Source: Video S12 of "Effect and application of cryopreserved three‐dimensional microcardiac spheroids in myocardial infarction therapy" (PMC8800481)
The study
The authors make heart muscle cells (cardiomyocytes) from human pluripotent stem cells, select them by the surface protein CD71, and gather them into small aggregates called microcardiac spheroids. They test how single cells and aggregates of different sizes cope with low oxygen, freezing and transplantation into infarcted rat hearts.

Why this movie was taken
The video has no descriptive caption. The text cites videos S10 to S13 with the tests on aggregates thawed after 6 months in liquid nitrogen, which include calcium staining and electrophysiology. This one most likely belongs to the electrophysiology, but that is inferred. It is a single transmitted-light view with a yellow cast and no evident fluorescent marker, showing one cell aggregate and a tapered object at the right that the paper does not name. The aggregate's size, exact cell line, frame interval and scale are not given.

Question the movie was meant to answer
What is the state of the aggregate after freezing and thawing, and does it show any activity while being examined?

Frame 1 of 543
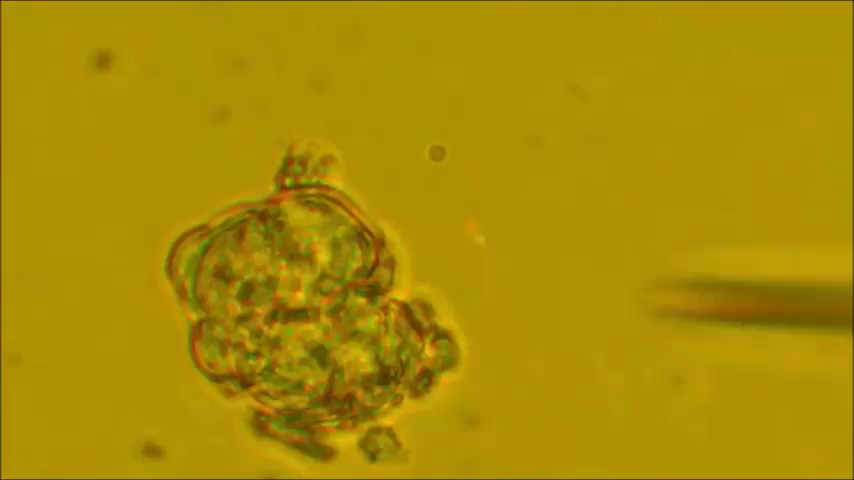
The subject is a small cluster of human stem-cell-derived cardiomyocytes, probably thawed after months in liquid nitrogen. In such cells generally, spontaneous depolarisation opens L-type calcium channels, the entering calcium triggers further release from the sarcoplasmic reticulum, and the sarcomeres shorten. Gap junctions pass the depolarisation from cell to cell, while cadherin junctions transmit the pull, so a healthy aggregate can twitch as one unit. Freezing threatens each step, because ice and osmotic stress can rupture membranes, break junctions and upset calcium handling. The test is whether the aggregate still holds together and beats.

At this moment the cells remain joined in a compact mass with two broad lobes, and smooth, rounded surfaces bound much of it, which suggests that adhesion survived. Small rounded cells or fragments cling to the lobe facing the tapered object and to the opposite ends of the mass; they may be loosely attached, damaged or dying cells, and shape alone cannot decide. The granular interior reflects many overlapping cells and does not report viability.

The tapered object is probably a glass micropipette for recording. It lies out of focus and clear of the cells, so no contact has been made. One still cannot show beating; that needs rhythmic, coordinated displacement in later frames.

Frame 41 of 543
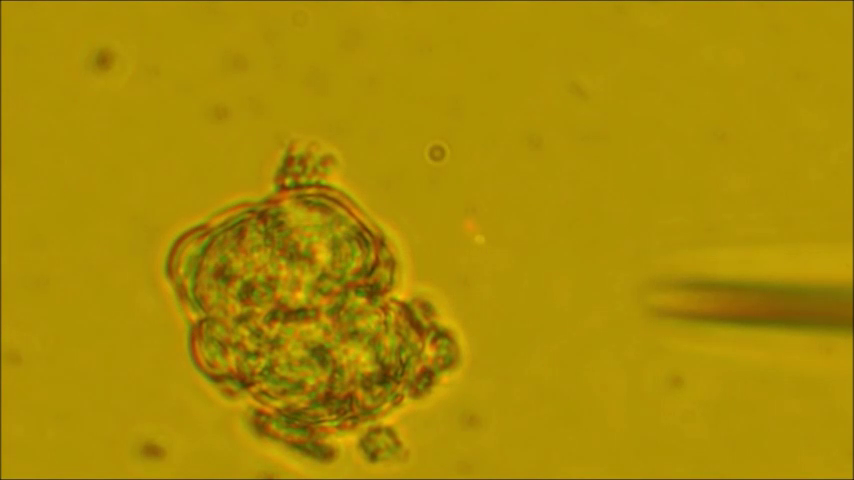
The cardiomyocytes probably beat once early in this interval and then rest. At frame 8 the cells leave their resting places within one frame step, the deformation peaks at frames 10 to 11, and the resting pattern is back by 14. The upper lobe's flanks slide toward the cleft by about 2% of the mass's length, the cells clinging to the far end of the lower lobe edge the opposite way, and rounded contours stand out beside the cleft. The specks on the dish stay put, so stage drift cannot explain it.

Opposed movement of the two lobes, a fast onset and full recovery are what coupled cells would show if a calcium rise engaged their sarcomeres and SERCA and the sodium-calcium exchanger then cleared it. Calcium itself is not visible, and no other beat follows for the rest of the interval, so rhythm is still unknown.

The finer texture that appears inside the cells is image sharpening, not a cell change. The cells do not swell, bleb or separate. The probable pipette is far away and still, so touch did not trigger the beat.

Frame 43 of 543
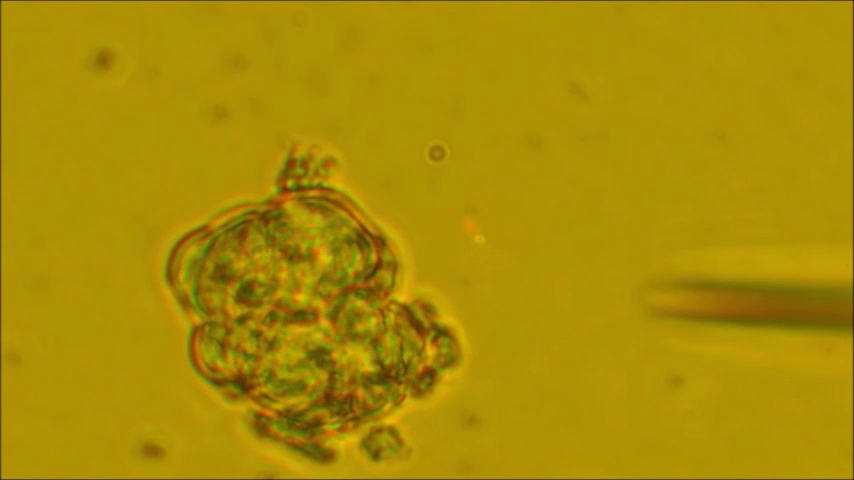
The cardiomyocytes probably begin a second beat here, after about 28 quiet frames. The cells hold their places until the last frame step. Then, by frame 43, rounded contours stand out in the lobe beside the clinging cells, next to the cleft, the texture of the other lobe changes, and the upper lobe's flanks start to slide toward the cleft. The onset comes 35 frames after the first, and the cells are moving in the same way as they did then.

If a calcium rise is engaging the sarcomeres, the shortening cells bulge and slide over one another and drag their neighbours through the cadherin junctions. Both lobes move within one frame step, which fits spread through gap junctions, but that is too fast here to show where excitation started. The shape of the outline changes little because much of the movement runs along it, not across it.

The specks on the dish and the probable pipette stay still, which argues against stage drift or refocusing, and bodily movement of cells in opposed directions is hard to attribute to image compression. The pipette remains clear of the cells, so contact did not trigger the beat. Relaxation is not yet shown.

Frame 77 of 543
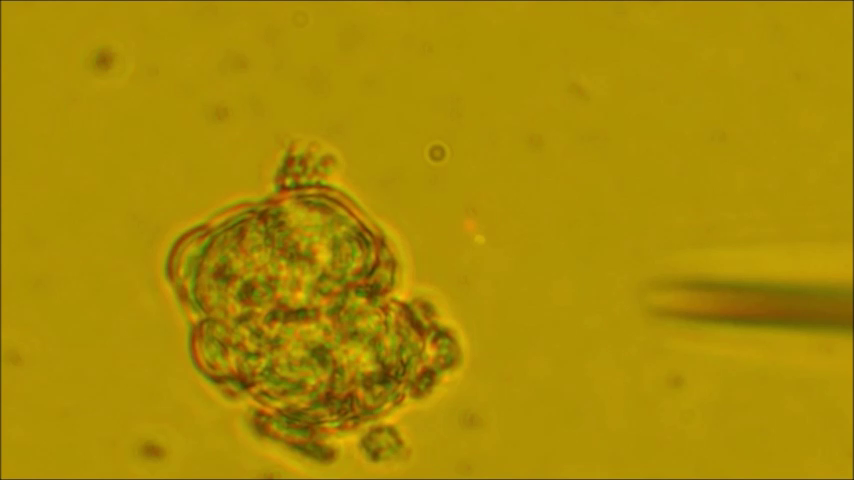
The cardiomyocytes probably complete their second beat, relax and then rest. Shortening is greatest around frame 46, when the upper lobe's flanks have slid about 2% of the mass's length toward the cleft and the cells clinging to the lower lobe have edged the opposite way. The cells return almost fully by about frame 50, the last small displacement fades more slowly, and they then stay still up to the current frame.

A few frames of shortening, a quick release and a slower tail followed by a longer rest are what a single contraction cycle would produce. SERCA would be pumping calcium back into the sarcoplasmic reticulum while the sodium-calcium exchanger expels some from the cell; the sarcomeres then release, and elastic recoil of the cells and their junctions returns the mass to its resting shape. None of these calcium movements is visible here.

The lobes and clinging cells stay attached, so adhesion withstands the movement. The probable pipette remains clear of the cells, making the beats likely spontaneous, though an unseen electrical stimulus cannot be excluded.

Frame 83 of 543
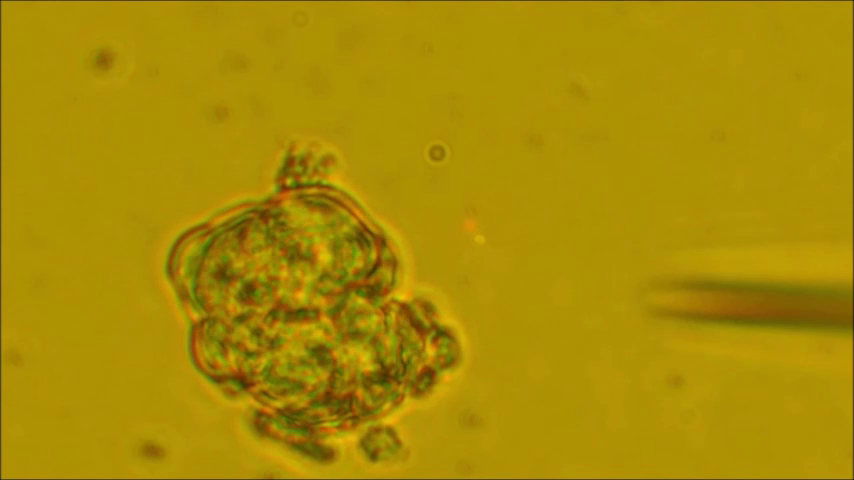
The cardiomyocytes probably beat a third time and have almost finished relaxing, so repeated beating is now well supported. From frame 78 the rounded contours beside the cleft stand out again, the upper lobe's flanks slide toward the cleft, and the cells clinging to the lower lobe move toward the upper one. Shortening is greatest at frames 79 to 80, partly held to 82, and largely reversed by the current frame.

Cardiomyocytes would behave this way if calcium entry triggers release quickly throughout coupled cells, while its removal by SERCA and the exchanger takes longer. Both lobes begin to move within one frame step, which fits shared excitation, though it cannot show which cell leads.

The onsets at about frames 8, 43 and 78 are 35 frames apart each time, so the rhythm is regular so far. The cells move by about 2% of the mass's length against specks that stay still, which image compression would not produce. The probable pipette stays clear of the cells, which favours spontaneous pacemaking, although electrical pacing is not excluded.

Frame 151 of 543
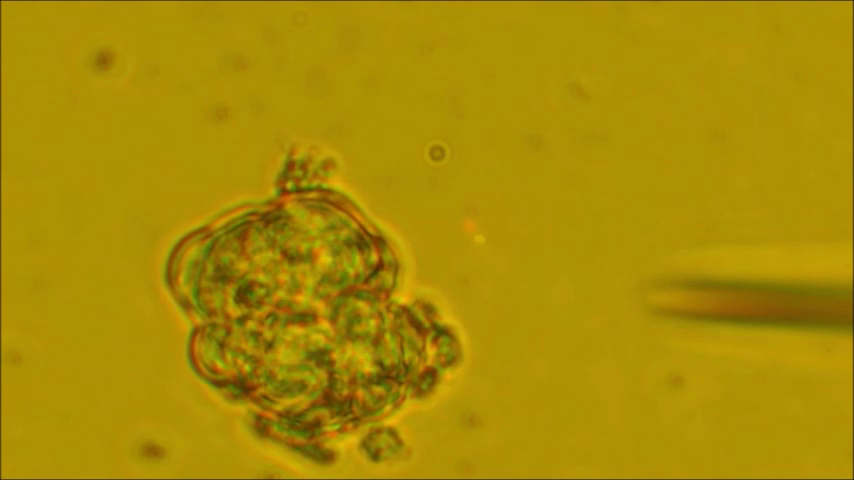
The cardiomyocytes miss an expected beat and then probably contract again at the end of the interval. Another beat was due near frame 113, but the cells show no opposed sliding toward the cleft there. From about frame 108 to 145 the whole mass instead rocks back and forth by roughly 1% of its length, blurring briefly, while the specks on the dish stay still. All its parts move nearly together, so this is probably a loosely attached aggregate jostled by fluid or handling, not a contraction.

At frame 150 the beat pattern returns: rounded contours stand out beside the cleft, the upper lobe's flanks slide toward the cleft and the lower lobe's clinging cells move up to meet them, and the movement is nearly full at the current frame. This fourth beat follows the third by about 72 frames, close to twice the earlier 35.

A pause of nearly two cycles could mean that a pacemaker kept its timing but one excitation failed to spread or to release enough calcium, or that pacing itself simply paused; the images cannot tell. The probable pipette has not touched the cells.

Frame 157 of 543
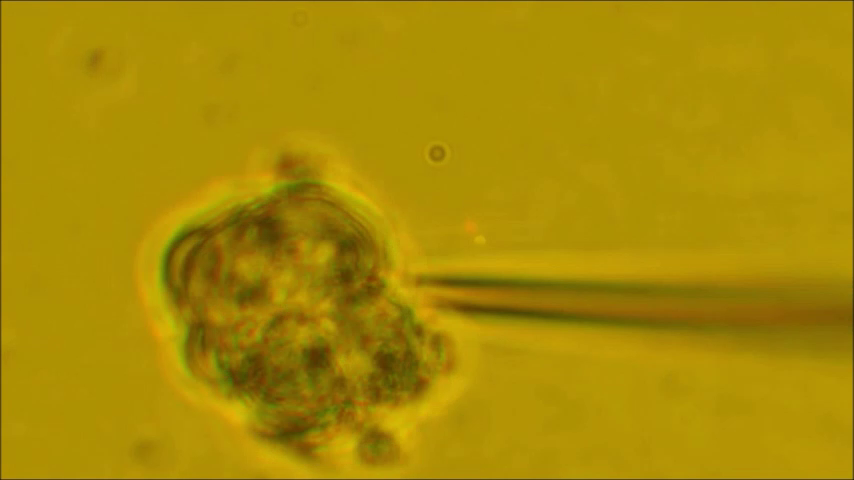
The cardiomyocytes are probably relaxing from their fourth beat when the recording is cut. Shortening peaks at about frame 152, and by 155 the cells have moved more than halfway back, so the beat shows both its rise and the start of its recovery.

Then, in one frame step, the whole mass blurs and darkens and the probable pipette appears beside the upper lobe, just above the cleft. That is a cut plus refocusing, probably above the earlier plane, so the softened cell borders do not mean swelling or death. The aggregate has probably been brought to the start of an electrical recording.

The lobes and most clinging cells remain attached. The tip reaches the bright fringe around the cells, but no dimple shows, so contact is uncertain. In patch clamp generally, the membrane seals to the glass and the amplifier reads action potentials; later movements could now be mechanically evoked.

The small ring stays sharp through refocusing, so it probably lies in the optics and says nothing about drift. The specks that blur along with the cells lie in the dish, and they stayed still during the earlier beats.

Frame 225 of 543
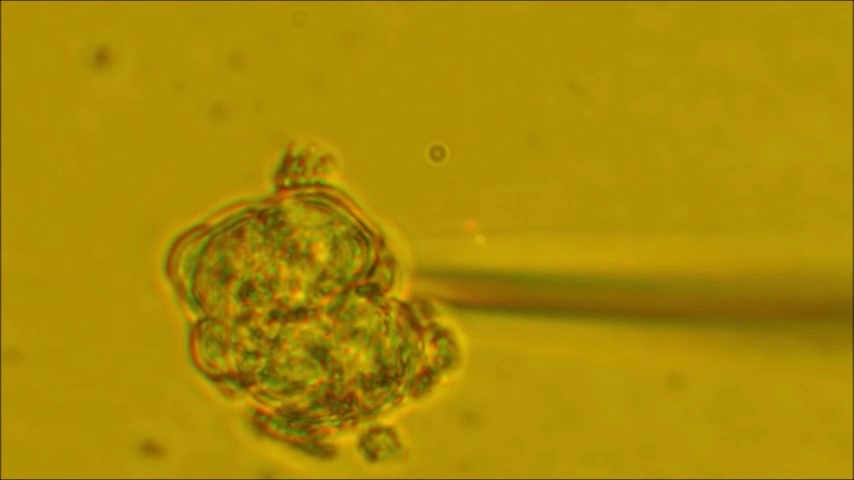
The cardiomyocytes probably beat twice while the view is being refocused. At frame 162 the upper lobe's flanks slide toward the cleft by about 3% of the mass's length and the lower lobe's clinging cells move the opposite way; the cells return by 167. Starting at about frame 193 the same movement appears and reverses by about 201. The onsets are roughly 31 frames apart, a little shorter than the 35 seen before the cut, so the cells keep contracting with the probable pipette beside them.

Two other changes are not biological. Around frames 181 to 186 the cells, the specks and the pipette all shift together, probably a nudge of the stage. Afterwards the cell borders, cleft and clinging cells sharpen steadily while the pipette blurs. That slow, one-way change is refocusing, and the apparent slimming of the mass is loss of the defocus fringe, not shortening.

With the borders in focus, both lobes keep continuous, rounded edges and a tight cleft, so the junctions are probably still holding. The tip now lies out of the plane of the cell edges, probably above it, so a membrane seal remains undemonstrated. A particle drifts past in moving fluid without disturbing the mass.

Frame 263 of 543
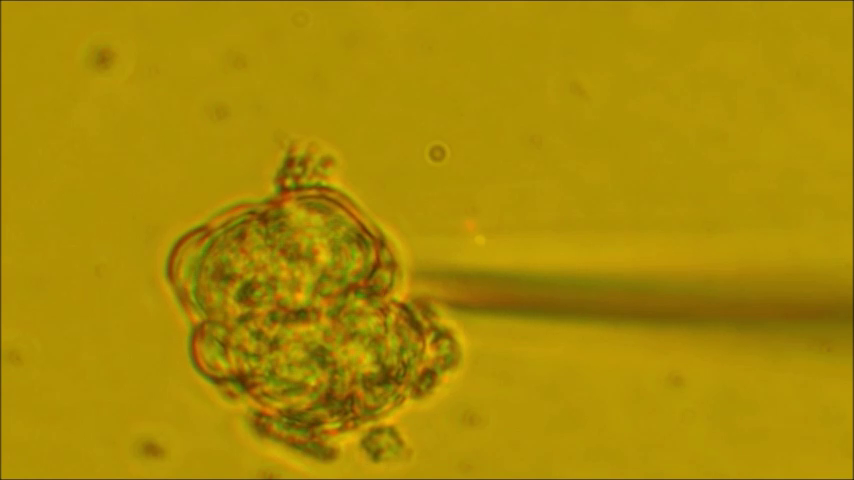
The aggregate skips a beat and then begins one in the last frame. Another contraction was due near frame 230, but the cells only settle slowly as the last refocusing ends, then keep their places for about 25 frames. The beat pattern is absent throughout. This is the second pause of nearly twice the usual interval, which could reflect a pacemaker that pauses, an excitation that fails to spread, or a calcium release too weak to move the mass. Quiet mechanics do not exclude electrical activity, because action potentials can occur with too little shortening to see.

At frame 263, about 70 frames after the last onset, both lobes start to move: the upper lobe's flank slides toward the cleft by about 1% of the mass's length, and the clinging cells of the lower lobe shift outward. The specks and the probable pipette stay still, so this is probably sarcomeres beginning to shorten, although one frame does not yet show the full movement.

The lobes stay joined without new blebs or swelling, so the nearby pipette is causing no visible injury. No dimple forms and the tip remains out of focus, so neither a seal nor a recording can be inferred.

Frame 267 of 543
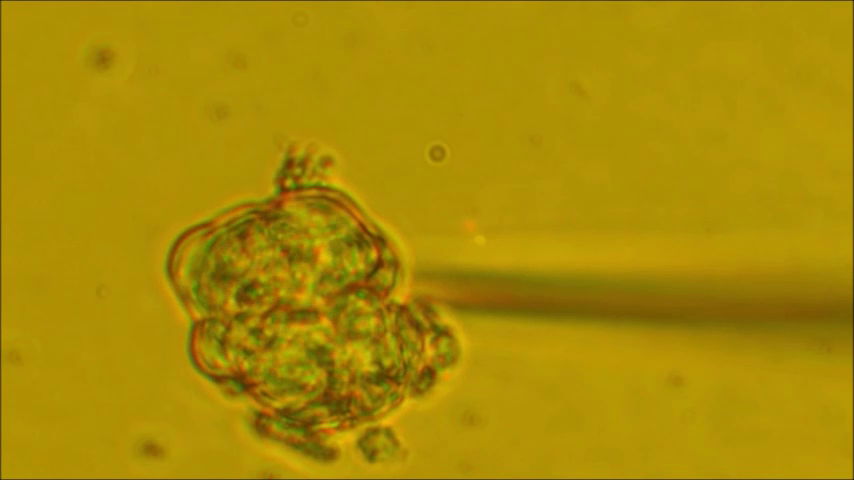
The cardiomyocytes probably contract here and are already starting to relax by the current frame. The movement that began at 263 becomes full at 265 to 266: the upper lobe's flanks slide toward the cleft by about 2 to 3% of the mass's length, the clinging cells of the lower lobe move toward the upper lobe and outward, and a rounded cell at the pipette end of the cleft stands out. By 267 much of that displacement has reversed.

Sarcomeres shortening in coupled cells would draw the two lobes together like this, while adhesion keeps the outline nearly unchanged because much of the sliding runs along it. Both lobes take part from the first moving frame, so the images cannot show where excitation began. The movement has the same form as the beats before the pipette arrived, so they probably involve the same contractile cells.

The probable pipette and the settled specks stay unchanged, so refocusing or stage drift is unlikely, and the still pipette makes a fresh mechanical trigger unlikely. Spontaneous pacemaking or an unseen electrical stimulus could explain the beat.

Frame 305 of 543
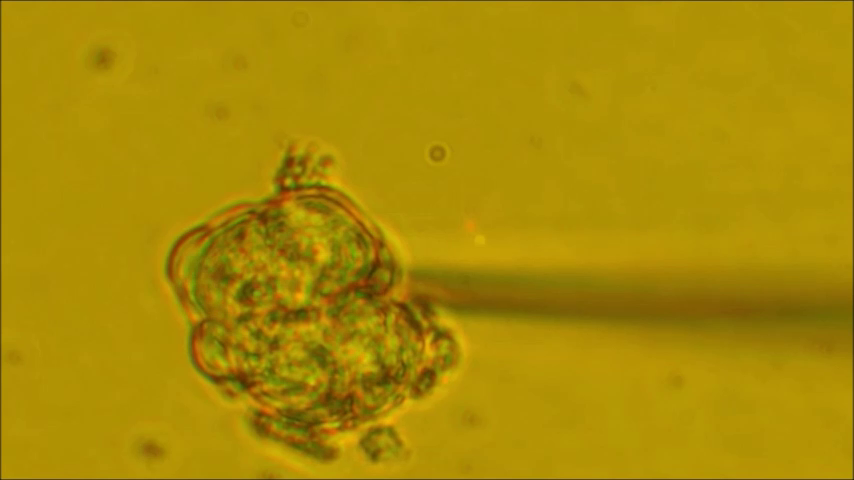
The cardiomyocytes probably finish relaxing and then rest. Most of the displacement is gone by about frame 270, and the rounded contours beside the cleft soften in both lobes over the next few frames. By about 13 to 19 frames, the small rounded profile at the pipette end of the cleft is distinct again, as it was before the beat. The pattern then changes only very slowly up to the current frame.

An abrupt onset, fast release, slower tail and long rest fit sarcomeres letting go as SERCA and the sodium-calcium exchanger lower cytosolic calcium, with elastic recoil returning the cells to place. No calcium or voltage is visible, but the full cycle strengthens the case that the aggregate still contracts.

No second beat occurs in this interval, which lasts about 42 frames from the last onset. That is a little longer than the 31 to 36 frames between most earlier beats, so the next is now due. The lobes stay joined, and the out-of-focus probable pipette makes no dimple, so a membrane seal is still undemonstrated.

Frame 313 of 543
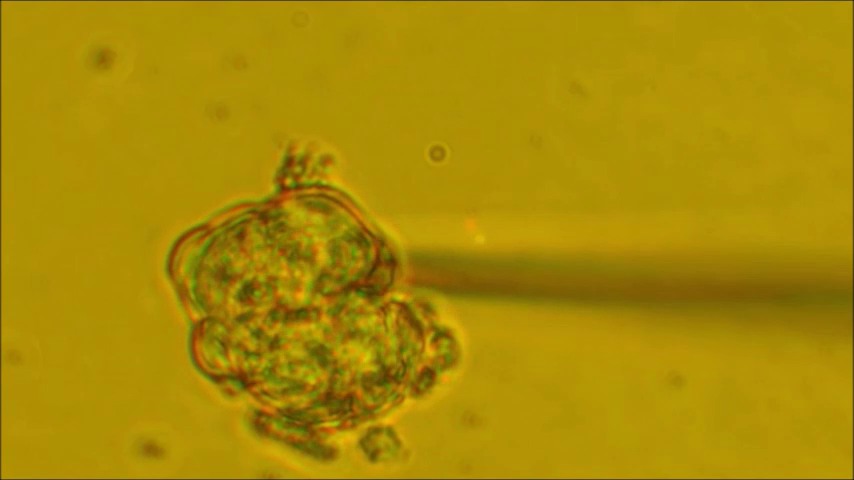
The cardiomyocytes probably beat again, and this time the probable pipette moves in the same frames, so the trigger is ambiguous. At frame 306 the upper lobe's flanks slide toward the cleft, the clinging cells of the lower lobe move to meet them, and rounded contours reappear beside the cleft. Shortening is greatest at 307 to 308, and by 312 the cells have largely returned, so contraction and most of the relaxation are seen here.

The onset comes about 43 frames after the last, near the earlier spacing, which fits spontaneous pacemaking with calcium release engaging the sarcomeres of coupled cells. The movement is somewhat smaller than in the previous beat.

The pipette shifts sideways toward the upper lobe in steps, at 306 to 307 and again at 312. Its first clear step coincides with the beat, so touch or local flow could have stretched the membrane and evoked it. A passive nudge is less likely, because the cells return while the pipette moves on. No dimple forms, so contact and a seal remain undemonstrated. The clinging cells below the tip look clearer because its blurred shadow has moved off them.

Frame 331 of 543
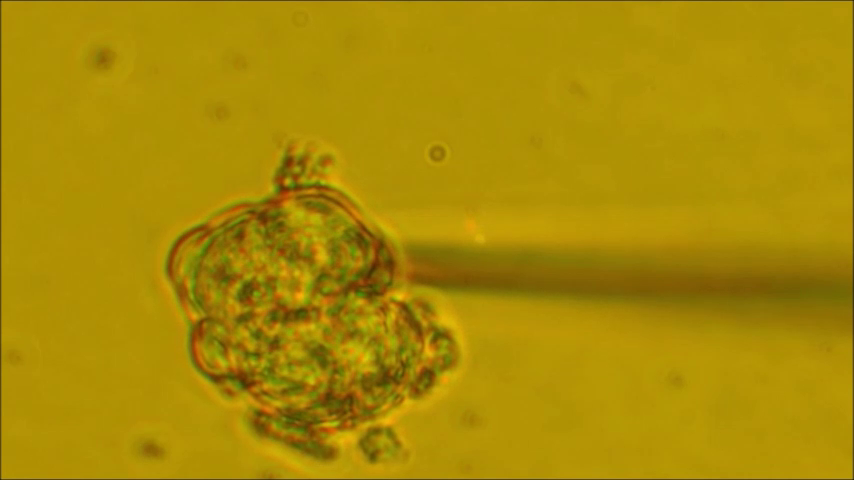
The cardiomyocytes are already close to rest at the start of this interval and stay there. A small remaining displacement and the last softening of the contours beside the cleft fade within the first frame or two. The inner texture then stays nearly constant, while the outer boundary and the clinging cells keep their places. This fits sarcomeres that have released as cytosolic calcium fell.

The probable pipette makes one last small sideways step at frame 314 and then holds its new position. The cells do not answer that step with another contraction, nor do they stay displaced with the glass. That favours active contraction over a passive nudge for the last beat, and weakens the idea that each pipette movement evokes one. Cells just after a beat may be refractory, however, so it does not rule out an evoked beat.

The upper lobe shows no dimple or membrane drawn toward the blurred tip, so a seal remains undemonstrated. With the pipette now still, another beat roughly 35 to 43 frames after the last onset would support intrinsic pacemaking.

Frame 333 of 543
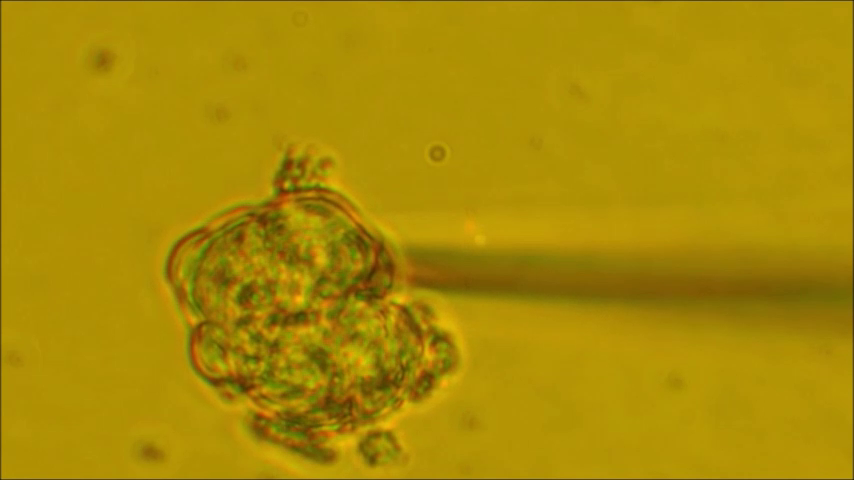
The cardiomyocytes probably remain at rest, with no convincing new twitch. The cell contours beside the cleft keep the relaxed pattern. In the last frame step the aggregate, the settled specks and the probable pipette all shift together, by about 1% of the mass's length, while the ring assigned to the optics hardly moves. Sarcomere shortening would instead move the two lobes against one another, so this shared movement is more likely vibration or a nudge of the stage. The slight change of texture in the lower lobe is no larger than that movement or compression could produce.

Rest is also what the earlier spacing predicts, because only 27 frames have passed since the last onset, against 31 to 43 between most earlier beats. The next beat would therefore still be due if the cells pace themselves. The lobes stay joined and no dimple appears beside the blurred tip, so a membrane seal remains undemonstrated.

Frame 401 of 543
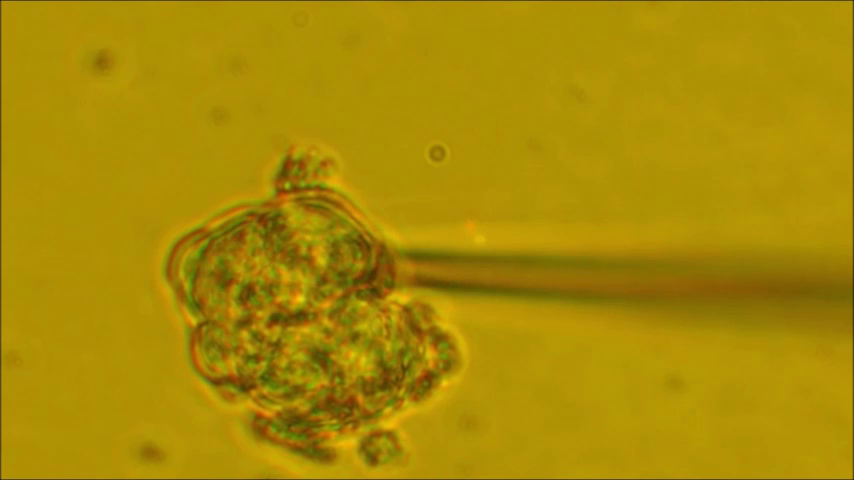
The cardiomyocytes probably beat again early in this interval, when the earlier spacing predicted, and then miss the next one. At frame 343 the upper lobe's flanks slide toward the cleft, a rounded cell beside the cleft stands out in the lower lobe, and the clinging cells move toward the upper lobe. Shortening peaks at 344 and is nearly gone by 349, so sarcomeres probably shortened and released. The onset came 37 frames after the last and the probable pipette held still, so a fresh touch is an unlikely trigger. This favours intrinsic pacemaking, although paced stimulation remains possible.

The cells then rest to the end of the interval. Another beat was due near frame 380, but neither lobe moves there, so it is truly absent. The pacemaker may have paused, or one excitation failed to spread or to release enough calcium; an action potential without movement would not show.

Late in the interval the pipette's edges sharpen while the cells and settled specks keep their focus, so the operator is probably lowering it toward the upper lobe's plane. The lobe shows no dimple, so a membrane seal remains undemonstrated.

